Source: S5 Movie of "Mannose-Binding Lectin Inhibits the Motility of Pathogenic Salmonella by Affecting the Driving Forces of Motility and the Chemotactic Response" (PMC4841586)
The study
The authors add MBL, a serum protein of innate immunity that binds mannose-rich surface sugars, to Salmonella enterica serovar Typhimurium and examine swimming, flagellar motor rotation, intracellular pH, membrane potential and chemotaxis.

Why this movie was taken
It is the treated example of the tethered-cell assay; S4 Movie is the untreated cell in motility buffer. Flagella are shortened by shearing, and a cell is stuck to the glass by one flagellum through anti-flagellum antibody, so that the motor turns the cell body. The cell here was treated with 2.5 µg/ml human MBL. The strain is probably wild-type st1wt, but the caption does not say. Single panel, dark-field microscopy, 40× objective, no fluorescent marker: the bright object on black is the cell body. The high-speed camera recorded at 10 ms intervals; the file holds many repeated frames (3025 frames), so playback timing is uncertain. The frame is 50 × 50 pixels; no scale bar or clock is given.

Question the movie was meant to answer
How does the body of a tethered cell rotate in the presence of MBL, in which direction or directions, how fast and how steadily?

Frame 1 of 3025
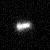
A single Salmonella cell is held to the glass by one sheared flagellum, so any torque its motor makes must turn the body instead of the filament. In this genus, protons flowing inward through the MotA/MotB stators drive the rotor, whose FliG, FliM and FliN proteins form the switch. Counterclockwise rotation is the default, and phosphorylated CheY binding to the switch favours clockwise rotation. A tethered body is a heavy load; in this regime speed roughly follows the proton motive force and the number of engaged stators, while reversals report on CheY signalling.

MBL has already been added. It probably binds surface sugars such as those of lipopolysaccharide, outside the membrane that houses the motor. The test is whether that contact reaches the motor, by lowering proton motive force or stator engagement (slower turning), altering switching (changed reversals), or sticking the body to the glass or hindering it (jerks or stalls).

At this moment the cell is a compact, strongly scattering rod lying nearly flat, with no obvious fragmentation. The tethering filament is not resolved, so the pivot is unknown. One orientation cannot show whether the motor is turning, or which way; MBL's effect also needs the untreated cell for comparison.

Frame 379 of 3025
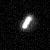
The motor is turning the tethered body in the presence of MBL, so the stators still have enough proton motive force to move this heavy load. The body sweeps a full circle about a fixed point roughly a quarter of its length from its middle, so the flagellar anchor is off-centre.

Rotation is mostly regular and one-way. Every six file frames the long arm advances by a similar angle, about 140° clockwise as displayed (middle half of steps 119–160°); 220° counterclockwise would give the same positions, so the sense is not settled. If file frames are 10 ms apart, this is about 6.5 turns per second clockwise or 10 counterclockwise. Slow shifts that appear when the cell is looked at only every 60 frames or so are several turns cut short by sampling.

A few brief breaks interrupt the turning, the clearest at frames 127–139, where the arm stays within 7° for one step and then lands about 140° the other way. A short CheY-P-driven reversal at FliM/FliN, a pause, or a catch on the glass could do this. In the untreated cell of S4 the body turns counterclockwise by a very even 36° per five frames; it sometimes stops but shows no clear reversal, so such quick breaks may be linked to MBL, though two cells cannot prove it.

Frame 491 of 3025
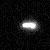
The motor breaks its rhythm just after frame 385 and then turns the cell steadily again. For two successive six-frame steps the long arm lands about 90° and 125° counterclockwise of where it was, instead of the usual 140° or so clockwise (as displayed). The next sixteen or so steps are regular, at 118–181° clockwise, several full turns without another visible break.

The break lasts about a dozen file frames, or some 0.1 s if these are 10 ms apart. A brief flip of FliM/FliN, probably with CheY-P bound, would carry the arm backward and let it resume at once with proton motive force intact; a momentary slowing or a catch on the glass would also shift the rhythm. Whole-turn ambiguity leaves these open.

The back-and-forth swings of 35–60° that seem to occur later in this interval appear only when every third step is viewed: three clockwise steps of 140° look like 60° clockwise, and small speed variations make them unequal. They are not evidence of switching. Full-size steps straight after the break show that stator drive did not fall.

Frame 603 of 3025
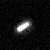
The motor keeps delivering torque in MBL and turns the body at its usual pace, with two short interruptions. Most six-frame steps of the long arm are 110–185° clockwise as displayed. Between frames 541 and 547 the body hardly moves (about 6°), then lands about 150° counterclockwise before normal stepping resumes; near frame 565 one step is only about 30°. A shortened step of about 77° comes near the end.

A near-still step followed by a full-size step the other way is what a brief reversal would give if the rotor flipped halfway through the first step, probably through CheY-P at FliM/FliN. A pause followed by a quick restart would look similar. If file frames are 10 ms apart, each break lasts roughly 0.1 s or less. Loss and rebuilding of proton motive force or of stators would probably be slower, so the drive seems intact.

The larger swings to and fro and the final near-halt seen by sampling every third step are whole turns cut short by sampling, so the cell does not dwell at one hindered angle here.

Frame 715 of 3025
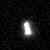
The motor turns the cell steadily in MBL through nearly the whole interval, with a single visible break near frame 697. Every other six-frame step carries the long arm about 100–200° clockwise as displayed (median about 150°), so the body completes some seven turns in that reading. If file frames are 10 ms apart, this is about 7 turns per second; counterclockwise rotation at about 10 would fit the same positions.

The one exception lands about 135° counterclockwise. It could be a flip of FliM/FliN lasting tens of milliseconds, or one unusually fast or slow stretch; normal stepping returns at once.

The run counterclockwise followed by a sweep back, apparent when every third or fourth step is viewed, comes from that sampling and is not a reversal. It therefore cannot compare torque in the two directions, although other tethered cells do turn about equally fast both ways (in E. coli, PMC6079164). Steady turning through all angles argues against an obstacle on the glass and shows sustained stator drive.

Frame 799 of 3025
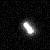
The motor's rotation is interrupted more often here, though each break is short and the usual pace returns between them. At the start the long arm lands about 120° counterclockwise (as displayed), near frame 751 about 60° counterclockwise, and near frame 787 it moves only about 40° clockwise. The other six-frame steps are 106–184° clockwise, as before.

Three breaks in about 84 file frames, some 0.8 s if these are 10 ms apart, fit brief CheY-P-driven flips at FliM/FliN, short pauses, or passing catches on the glass. The steps alone cannot separate these, because hidden whole turns remain possible. Full-size steps on either side mean that proton motive force was sufficient throughout.

The arm's apparent creep and its repeated return to one angle arise when every second or third step is viewed: three regular steps nearly close a whole number of turns with a fixed remainder. They therefore do not point to hook recoil or to MBL sticking the body at that orientation.

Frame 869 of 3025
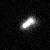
The motor drives the cell through an unbroken one-way run in MBL. All twelve successive six-frame steps of the long arm are alike, 125–169° clockwise as displayed, with no reversal or pause: about 4.7 turns in 70 file frames, or about 6.5 turns per second if these are 10 ms apart. The same positions would also fit counterclockwise turning by about 220° per step, roughly 10 turns per second.

Such even stepping suggests steady torque from the engaged stators, with the FliM/FliN switch held in one state, so proton motive force is sufficient. The slower counterclockwise run of 65–90° steps seen when every second step is viewed is the same motion undersampled: two steps of 140° clockwise leave the arm 80° counterclockwise.

The run has the same pace as the earlier stretches between breaks, so it is this motor's ordinary rotation and not a special fast phase. The body passes every orientation without lasting hindrance. MBL therefore does not prevent smooth rotation in this cell, even if it contributes to the breaks.

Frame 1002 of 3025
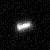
The motor continues its smooth one-way turning almost throughout this interval, so the run just described did not end in back-and-forth motion. Twenty-one of twenty-two six-frame steps of the long arm are 116–189° clockwise as displayed, with a median of about 150°. Only one step, near frame 979, departs, landing about 120° counterclockwise, and regular stepping resumes immediately.

That single break could be a short flip of FliM/FliN as CheY-P binds and leaves, or a change of speed within one step. It lasts no more than about ten file frames, or 0.1 s if these are 10 ms apart. The larger swings in both directions seen by viewing every third or fourth step reflect sampling of a nearly constant rotation.

The long uninterrupted stretch means that the stators stay engaged and the switch mostly stays in one state. The interval gives no sign of MBL slowing the motor or holding the body on the glass; the breaks, not the pace, are what needs explaining.

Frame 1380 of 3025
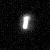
The motor keeps the body turning at a constant average pace in MBL, with only three clear breaks in nearly 380 file frames. Sixty of sixty-three six-frame steps of the long arm are about 85–190° clockwise as displayed (median 142°), the same as at the start of the movie. The exceptions, near frames 1027, 1099 and 1159, land about 50°, 85° and 130° counterclockwise; after the last, more than 200 frames pass without another.

If file frames are 10 ms apart, that quiet stretch lasts over 2 s, and the cell turns at about 6.5 turns per second in the clockwise reading, or about 10 counterclockwise. A motor held in one switch state for this long implies little CheY-P-driven switching at that time. An unchanged pace gives no hint that proton motive force or stator number is running down.

The far tip is fanned out in many images, as expected for an arm sweeping during each exposure. The apparent slow run ending in a pause, seen every tenth step or so, is a sampling effect.

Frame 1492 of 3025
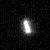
The motor continues at its usual pace in MBL and is interrupted once or twice. The long arm advances 100–175° clockwise as displayed in nearly every six-frame step. Near frame 1423 one step lands about 45° counterclockwise, and near frame 1471 another lands about 150° counterclockwise; the second could also be an unusually large clockwise step of about 210°, so only the first is a clear break.

An isolated break between full-size steps fits a brief CheY-P-driven flip of FliM/FliN that begins and ends within tens of milliseconds, if file frames are 10 ms apart. A short pause or a passing catch at the glass would also fit. Stator torque is unchanged before and after, so proton motive force has not visibly dropped.

The cell has no slow phase here: drifts of 15–45° appear only when every third step is viewed, because three regular steps leave the arm slightly behind a whole turn. The widened far tip therefore fits ordinary rotation and does not require hidden reversals.

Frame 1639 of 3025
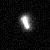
The motor's regular turning is broken several times in this interval, but its pace between breaks is unchanged. The long arm lands about 80° counterclockwise (as displayed) near frame 1495. It makes two off-rhythm steps near frames 1573–1585 and stays within 2° between frames 1609 and 1615. The other six-frame steps are 100–190° clockwise.

The near-still step shows how such a break can look: the body holds almost the same orientation in two different images and moves on in the next step. That could be a pause of the motor, or a reversal that undoes the first half of the step. CheY-P at FliM/FliN could produce either; a catch on the glass is also possible. If file frames are 10 ms apart, the break lasts about 0.06 s.

The cell was not slow before and did not become fast now; that contrast came from changing the sampling. Immediate return to full-size steps means that the stators keep delivering torque, against a progressive loss of proton motive force so far.

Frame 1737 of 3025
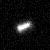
The motor turns the body smoothly and one way through the whole interval in MBL. All sixteen six-frame steps of the long arm are 107–157° clockwise as displayed, about 5.7 turns in this reading, with no reversal, stop or off-rhythm step. If file frames are 10 ms apart, the speed is about 6 turns per second (or about 10–11 counterclockwise if the arm goes the long way round).

Steady torque from the engaged stators, with FliM/FliN held in one state, explains this simply. Coming straight after an interval with several breaks, it shows that interruptions come in patches between clean runs, as expected if CheY-P or contact with the glass acts intermittently.

The near-halt, acceleration and return that seem to occur when every second or third step is viewed are not real: three steps of about 125° nearly complete a turn, so the arm appears to stand still. The fanned far tip at that supposed halt fits an arm still sweeping. Proton motive force therefore remains sufficient, and MBL is not holding the cell.

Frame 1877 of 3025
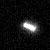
The motor keeps turning the cell at its usual rate and is broken by one short cluster of interruptions. Up to frame 1813 thirteen six-frame steps are regular, 107–163° clockwise as displayed. Then the long arm stays at the same angle for one step, lands about 115° counterclockwise in the next, recovers for one step and advances only about 45° before the rhythm returns.

The sequence of still step, opposite step and recovery occupies about four steps, or some 0.2–0.3 s if file frames are 10 ms apart. It fits one or two brief reversals through CheY-P at FliM/FliN better than a single smooth slowing. A stop followed by a jerky restart, as from a weak catch on the glass, remains possible.

Full-size steps before and after mean that stator torque was available throughout, so proton motive force has not visibly run down. The pace between breaks matches the preceding smooth run, so the motor has not entered a separate fast phase.

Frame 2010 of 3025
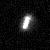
The motor turns the body one way almost without interruption in MBL. Twenty-one of twenty-two six-frame steps of the long arm are 88–193° clockwise as displayed, with a median near 147°; only the last, near frame 2005, is short at about 70°. After the cluster of breaks just before, the rotor has settled again into one switch state.

If file frames are 10 ms apart, the run lasts about 1.3 s at nearly 7 turns per second, with about 10 counterclockwise as the alternative. The engaged stators therefore still deliver full torque, and proton motive force is sufficient. The final short step could be a brief slowing, a quick flip of FliM/FliN and return, or drag on the glass.

Swings counterclockwise and back, apparent when every third or fourth step is viewed, are this same rotation undersampled. They do not show reversals or a slower return stroke.

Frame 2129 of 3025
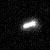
The motor runs slightly faster than usual in MBL and is broken only once. The long arm's six-frame steps are mostly 112–197° clockwise as displayed, with a median near 158° compared with about 140° before. One step, near frame 2107, lands about 70° counterclockwise, and the rhythm returns in the next.

In the clockwise reading this is just over 7 turns per second if file frames are 10 ms apart; read counterclockwise, the motor would instead be slightly slower, about 9. Such a modest change could come from one more or one fewer engaged stator, small changes in drag near the glass, or chance, and it is within the spread seen before.

The single break is too short for a loss and recovery of proton motive force to be likely; a flip of FliM/FliN, probably through CheY-P, or a momentary hitch fits better. The slowing from large to small steps seen every third or fourth step is only sampling of this nearly steady rotation.

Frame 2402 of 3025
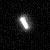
The motor turns the cell steadily for most of this long interval in MBL, with a patch of interruptions near frames 2197–2220 and scattered ones later. In that patch the long arm moves only about 15°, lands about 110° counterclockwise (as displayed), makes one normal step and lands about 85° counterclockwise. Another step, near frame 2299, lands about 50° counterclockwise. Two off-rhythm steps near frame 2383 could be either reversed or unusually large clockwise steps of about 210°. The other six-frame steps are 86–183° clockwise.

Close repetition of still and opposite steps fits two brief reversals in succession, as when CheY-P binds and leaves FliM/FliN while its level is high; a body rubbing against the glass could do the same. If file frames are 10 ms apart, the patch lasts about 0.2–0.3 s.

The arm visits all orientations, so the narrow sector suggested by seven samples is chance and gives no support for confinement or sticking by MBL. The steady pace between breaks means that the motor stays powered.

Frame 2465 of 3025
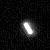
The motor makes a clean one-way run in MBL, with no reversal or stop. Ten of eleven six-frame steps of the long arm are 125–187° clockwise as displayed, and the last eases to about 80°. If file frames are 10 ms apart, the cell turns at about 7 turns per second for roughly 0.6 s, or at about 10 in the counterclockwise reading.

The FliM/FliN switch thus probably stays in one state while the stators pull steadily, so the patch of interruptions before this left no lasting effect. The shorter step at the end may be the start of a slowing; drag, a quick reversal within the step, or a brief pause could each cause it.

The small counterclockwise advances broken by one fast shift back are a product of viewing two steps at a time and then one: two regular clockwise steps look like a slow counterclockwise move, and one looks like a jump. The body passes all orientations, so nothing holds it at one angle.

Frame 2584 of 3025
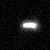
The motor slows and is repeatedly interrupted in this interval, its most disturbed stretch so far, and then recovers. The long arm's six-frame steps shorten to about 95° and 30° clockwise as displayed near frame 2470 and return to about 150°. One step, near frame 2497, then lands about 125° counterclockwise, followed by only about 45°, 60° and 30°. Steps of 100–115° and then about 145° follow, so the usual pace is back by about frame 2540.

If file frames are 10 ms apart, the second slowing lasts some 0.3–0.4 s. The gradual climb back is natural for a clockwise-turning body that has been checked; read counterclockwise it would be a sudden speeding to nearly a turn per step, so this favours the clockwise reading.

A reversal through CheY-P at FliM/FliN may have begun it, with several short reversals or drag against the glass keeping progress low. Temporary loss of one or more stators is also possible, since rebinding would restore speed in steps. MBL could promote contact with the glass, but nothing here shows that. Recovery argues against a failing proton motive force. The near-halt seen every third step at the end is not real.

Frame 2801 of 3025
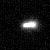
The motor goes from its slow patch through a short, irregular, probably faster stretch and back to steady turning in MBL. Just after frame 2587 one six-frame step of the long arm is short, about 65°. For the next five steps the arm lands near or beyond half a turn, equivalent to about 180–220° clockwise as displayed, apart from one that lands about 70° counterclockwise. From about frame 2625 the steps settle at 85–170° clockwise, with one short step near frame 2671 and one break near frame 2725, where the arm lands about 40° counterclockwise.

In the clockwise reading the quick stretch reaches about 8–10 turns per second if file frames are 10 ms apart. A stator joining, lower drag as the body lifts from the glass, or brief reversals hidden in the large steps could explain it.

The cell shows no lingering at one angle: the small shifts late in the interval belong to regular turning viewed every sixth step. The motor therefore recovers fully after its slowing, and neither stator drive nor proton motive force is permanently reduced.

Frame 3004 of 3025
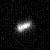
The motor turns the body in one of its steadiest runs in MBL, slightly slower than before. From frame 2801 to about 2995 all thirty-two six-frame steps of the long arm are 78–156° clockwise as displayed, with a median near 125°. Only the last step, near frame 2995, breaks the rhythm, landing about 115° counterclockwise.

If file frames are 10 ms apart, the cell turns at just under 6 turns per second for nearly 2 s without a visible reversal. The speed is about a tenth below the average of the recording. Lower torque or more drag could account for it; in the counterclockwise reading the motor would instead be slightly faster, so it cannot be taken as falling proton motive force.

The switch probably stays in one state until the final step, which may be a brief flip of FliM/FliN. The dim, fanned body at the end is seen repeatedly when the arm points the same way, so it need not mark faster motion. Slow one-way drift at 2 turns per second appears only when every fifth or sixth step is viewed.

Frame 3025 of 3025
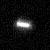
The motor makes one more brief break and resumes its usual turning as the recording ends. In the last four six-frame steps the long arm goes about 170° clockwise as displayed, lands about 60° counterclockwise, and then advances about 130° and 155° clockwise. The third and fourth steps are the ordinary pace of this cell, about 6.5 turns per second if file frames are 10 ms apart; treating each as a single 10 ms image would give nearly 40, implausible for this load.

The off-rhythm step could be a flip of FliM/FliN through CheY-P that lasts less than a tenth of a second, or a short check on the body.

Over the recording the arm is more blurred when its clockwise step is larger, which favours clockwise as the true main direction; the untreated cell of S4 turns counterclockwise and is more blurred when its counterclockwise step is larger. The pace has stayed nearly constant, so the motor ends powered in MBL, with proton motive force showing no visible decline. What sets this cell apart from that untreated one is its many brief breaks, which may reflect switching but are not proved to be caused by MBL.

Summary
In a tethered *Salmonella* cell, protons flowing through the MotA/MotB stators turn the rotor, and because the flagellum is fixed to the glass, the body turns instead. CheY-P binding at FliM/FliN changes the direction. MBL was present throughout, so its onset of action was not recorded. Images six file frames apart are all different, at least 505 distinct ones, so the recording is longer than 433 images at 10 ms would allow. If file frames are 10 ms apart, it covers about 30 s.

The body turned about an off-centre anchor from start to end. Its long arm advanced by a nearly constant angle every six frames, about 140° clockwise as displayed (or 220° counterclockwise), and 89% of steps lay within 60° of this. Runs without any break include frames 799–869, 1639–1737 and nearly all of 2801–3004. About forty brief breaks, usually one or two steps long, interrupted the turning; the clearest are at frames 127–139, 541–553, 1813–1840 and 2197–2220. The most disturbed stretch was a slowing at about frames 2465–2540, followed by full recovery. The average pace did not decline, so proton motive force had not collapsed. A stable partial drop cannot be excluded.

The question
In MBL the body rotates mostly one way and at a steady average pace, with frequent short interruptions that may be reversals or pauses. The prolonged back-and-forth motion and near-halts suggested by sparse viewing are mostly the same rotation undersampled.

Clockwise as displayed is the likelier main direction: the arm is more blurred when its clockwise step is larger, and the slowing near frame 2500 recovers gradually in that reading. The speed would then be about 6.5 turns per second at 10 ms per file frame (about 10 if counterclockwise), within the range of other tethered cells (in *E. coli*, about 4 ± 3 per second; PMC6079164). The motor's own direction cannot be assigned without the viewing side.

The untreated cell in S4 turns counterclockwise by about 36° every five frames, roughly 2 turns per second at 10 ms per file frame, with much smaller step-to-step variation. It shows no clear reversal but stops at least twice, once for about 50 frames, so stopping does not require MBL. The treated cell is not slower than this one. The cells differ in size and anchoring, so they cannot give the effect of MBL on speed; many cells are needed.

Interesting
1. The treated cell has frequent brief breaks, while the untreated one has only slowings and stops. Some breaks show a still step followed by a step the other way, as a reversal would give. This may mean more CheY-P-driven switching in MBL; I am sure of the breaks, moderately sure that some are reversals, and unsure of the cause. Film faster, so that each step is under a quarter turn, and compare many cells and a *cheY* deletion with and without MBL.

2. The treated cell probably turns opposite to the untreated one as displayed. If both were viewed from the same side, MBL might favour the non-default state, but this could also be chance between cells; confidence is low. Record the same cell before and after adding MBL.

3. The slowing near frame 2500 recovers within a few tenths of a second. Clustered reversals, contact with the glass, or stators leaving and rejoining could explain it; confidence in the cause is low. Follow a bead on a flagellar stub, away from the glass, alongside a membrane-potential reporter.

